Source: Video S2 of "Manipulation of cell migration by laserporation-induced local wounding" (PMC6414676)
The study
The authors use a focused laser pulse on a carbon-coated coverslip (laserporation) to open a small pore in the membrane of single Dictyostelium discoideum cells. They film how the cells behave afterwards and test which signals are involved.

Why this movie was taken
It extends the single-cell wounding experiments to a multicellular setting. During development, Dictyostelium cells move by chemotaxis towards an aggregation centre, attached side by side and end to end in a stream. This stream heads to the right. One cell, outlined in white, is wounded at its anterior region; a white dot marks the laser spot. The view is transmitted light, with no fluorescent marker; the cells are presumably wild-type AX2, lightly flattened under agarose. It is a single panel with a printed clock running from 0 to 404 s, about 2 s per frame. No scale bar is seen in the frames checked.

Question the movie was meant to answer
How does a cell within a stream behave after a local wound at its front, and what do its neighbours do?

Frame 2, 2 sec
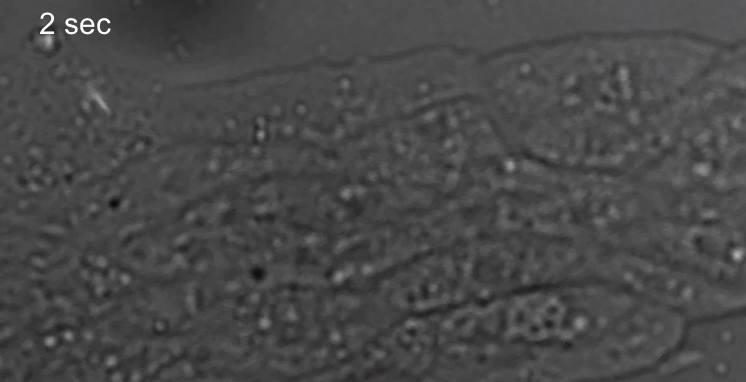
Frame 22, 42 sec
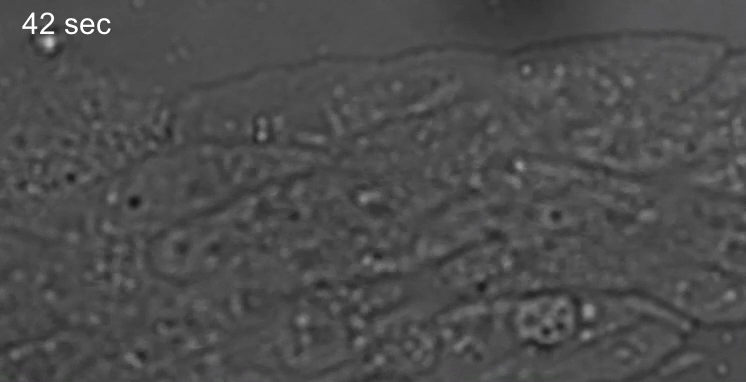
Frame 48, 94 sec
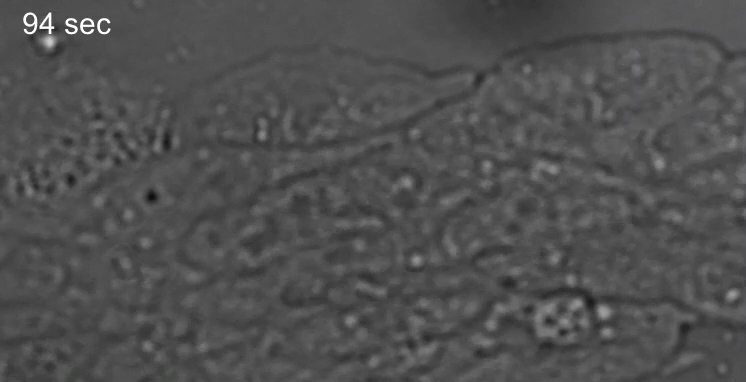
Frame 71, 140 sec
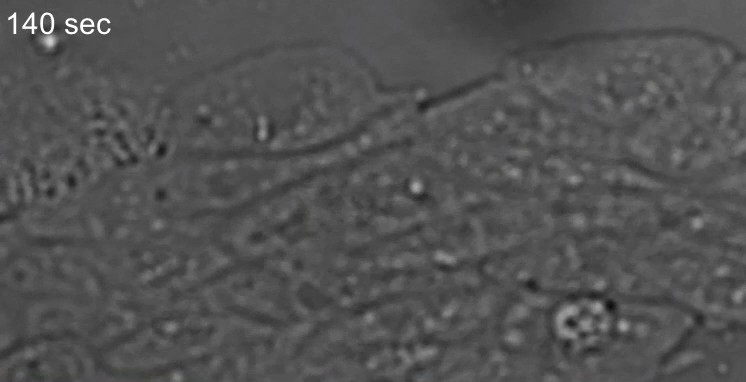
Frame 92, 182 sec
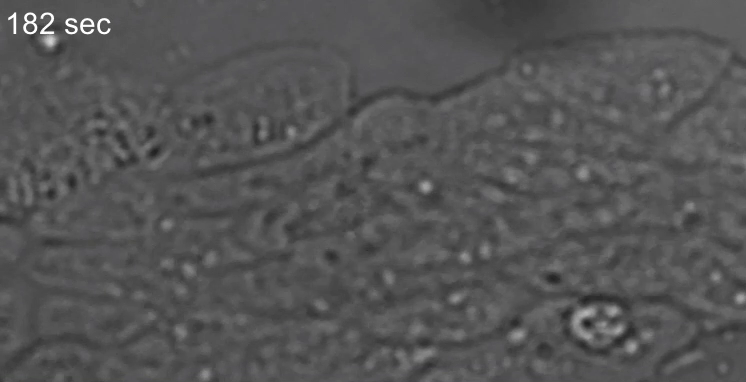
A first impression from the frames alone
The wounded cell withdraws its front only after a long delay, then at two speeds. Frames: the laser dot appears at 16 s, yet the front still meets the cell ahead at 42 s. The tip tapers from about 60-94 s, slides back steadily until about 160 s, and afterwards the blunt end recedes much more slowly while the rear shifts backward. Established (from the notes): isolated wounded cells respond within tens of seconds, and such pores close within seconds. Inference: the pore is probably sealed before the cell leaves, so adhesion, confinement or the cAMP cue may hold the front until a release threshold is crossed. Fast peeling followed by slow repolarised crawling would give the two speeds.

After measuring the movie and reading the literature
Wounded stream cell reverses inside before its tip lets go
In the one filmed slime-mould cell wounded while moving in a stream, the contents of its front half turned backwards within about 10-16 seconds, but its tip stayed with the cell ahead for about 55 seconds before it let go.

This rests on one stream cell, and the tests that would settle it (more stream cells, a sham pulse, adhesion mutants) are not in the files. 

A Dictyostelium cell at the edge of an aggregation stream is wounded near its front. The first reader saw its front leave late and at two speeds, and suggested that it waits for a release threshold. The late departure of the tip is real. The cell as a whole does not wait.

The laser dot is at 16 s. The tip stays against the cell ahead until about 70 s, when a dark detachment point appears and slides back. Drift is negligible. One hidden gap, about four frames, falls between frames 7 and 8; the stage is moved to bring cells to the fixed laser spot, which probably explains it. It precedes the dot; if the pulse fell inside it, delays would be up to about 10 s longer.

Granules in the front half run forward until about 26-30 s, then turn back. Rearward flow is seen in 5 of 5 boxes at 26-32 s, against 53 of 660 neighbour windows. The interior therefore reverses 10-16 s after the wound, about 40 s before the tip leaves. In one isolated cell wounded five times, fronts retreat after 4-24 s, and flow leads the front by 0-12 s in the 4 wounds that can be read. So isolated fronts lag a little too; the stream tip lags about three times longer or more.

The two speeds are partly right. The shoulder recedes at 4.3-4.6 um/min until 148 s, then 1.9. The tip peels at about 5, stalls, collapses at about 10, then creeps at 2 (hand-read). In the published outlines the rear hardly moves up to 126 s, so the fast phase is shortening; that the slow one is crawling is inference.

The likeliest account is a tether at the contact with the cell ahead. An anchor at the substrate or the wound patch is the main rival, though the first hold is well ahead of the wound. Adhesion and force were not imaged.

The source paper reports the reversal in 30 cells and says that it surmounts cell adhesion; Fig. 2B shows the drawn-out tip at 66 s, and Fig. 3 has no stream. It does not time interior against tip. Hold and release at cell contacts is known in fly hemocytes, so this is a new case of a known kind.

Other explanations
(1) Tip held by the substrate, agarose confinement or a carbon-bonded wound patch, about 20%. For: wounded sites do not move relative to the substrate and are later shed (review); the stall at x about 424-427 is roughly 2 um from the dot. Against: the first hold is at x about 500, about 70 px (4 um) ahead of the dot, at the contact with the cell ahead; a junction between two neighbours also lies at the stall. Not separable here.
(2) Ordinary variation between cells or shapes, about 12%. For: one cell only; isolated fronts range from 4 to 24 s; centroid speed needs about 60 s to peak (Fig. 1D). Against: 54 s lies outside the 5 isolated events, but these come from one cell.
(3) Whole-cell decision delayed until a release threshold or loss of the cAMP cue, the first reader's main idea, about 8%. Against: 5 of 5 front boxes reverse within 10-16 s.
(4) Artefact of clock, drift or display, about 5%. The gap precedes the dot and drift is absent.

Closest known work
Nearest opened: PMC6414676 (the source): same cell, same reversal, tapered outline at 66 s. Left as new: the interior reverses about 40 s before the tip leaves, and the peel-stall-collapse of the tip, in one cell. PMC4398973 (opened at passages): colliding fly hemocytes form an intercellular adhesion, build lamellar tension and recoil; laser cutting gives a fast recoil, then a slower phase. Same: hold and release at a cell contact. Differs: no wounding-induced reversal; adhesion, actin and tension measured there, not here. PMC10886852 (review, opened at passages): wounded membrane stays fixed to the substrate and is shed, which supports rival 1. PMC5964096 (abstract only): pores close in 2-4 s. PMC7213982 (abstract only): contact-following locomotion, no wounding.

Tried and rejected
Automatic particle tracking jumped between objects and was discarded. A first flow measurement hit its search limit and was replaced. A two-speed model for the tip was rejected. Went against the reading: isolated fronts also hold for 16-24 s after 2 of 5 wounds; isolated flow also leads the front by up to 12 s, and was unresolved in wound 2 and already rearward before wound 4; stream flow weakens to 3 of 5 boxes at 74-86 s and 92-98 s; neighbours show rearward flow in 8% of windows. Searches for stream-cell detachment gave no direct match.

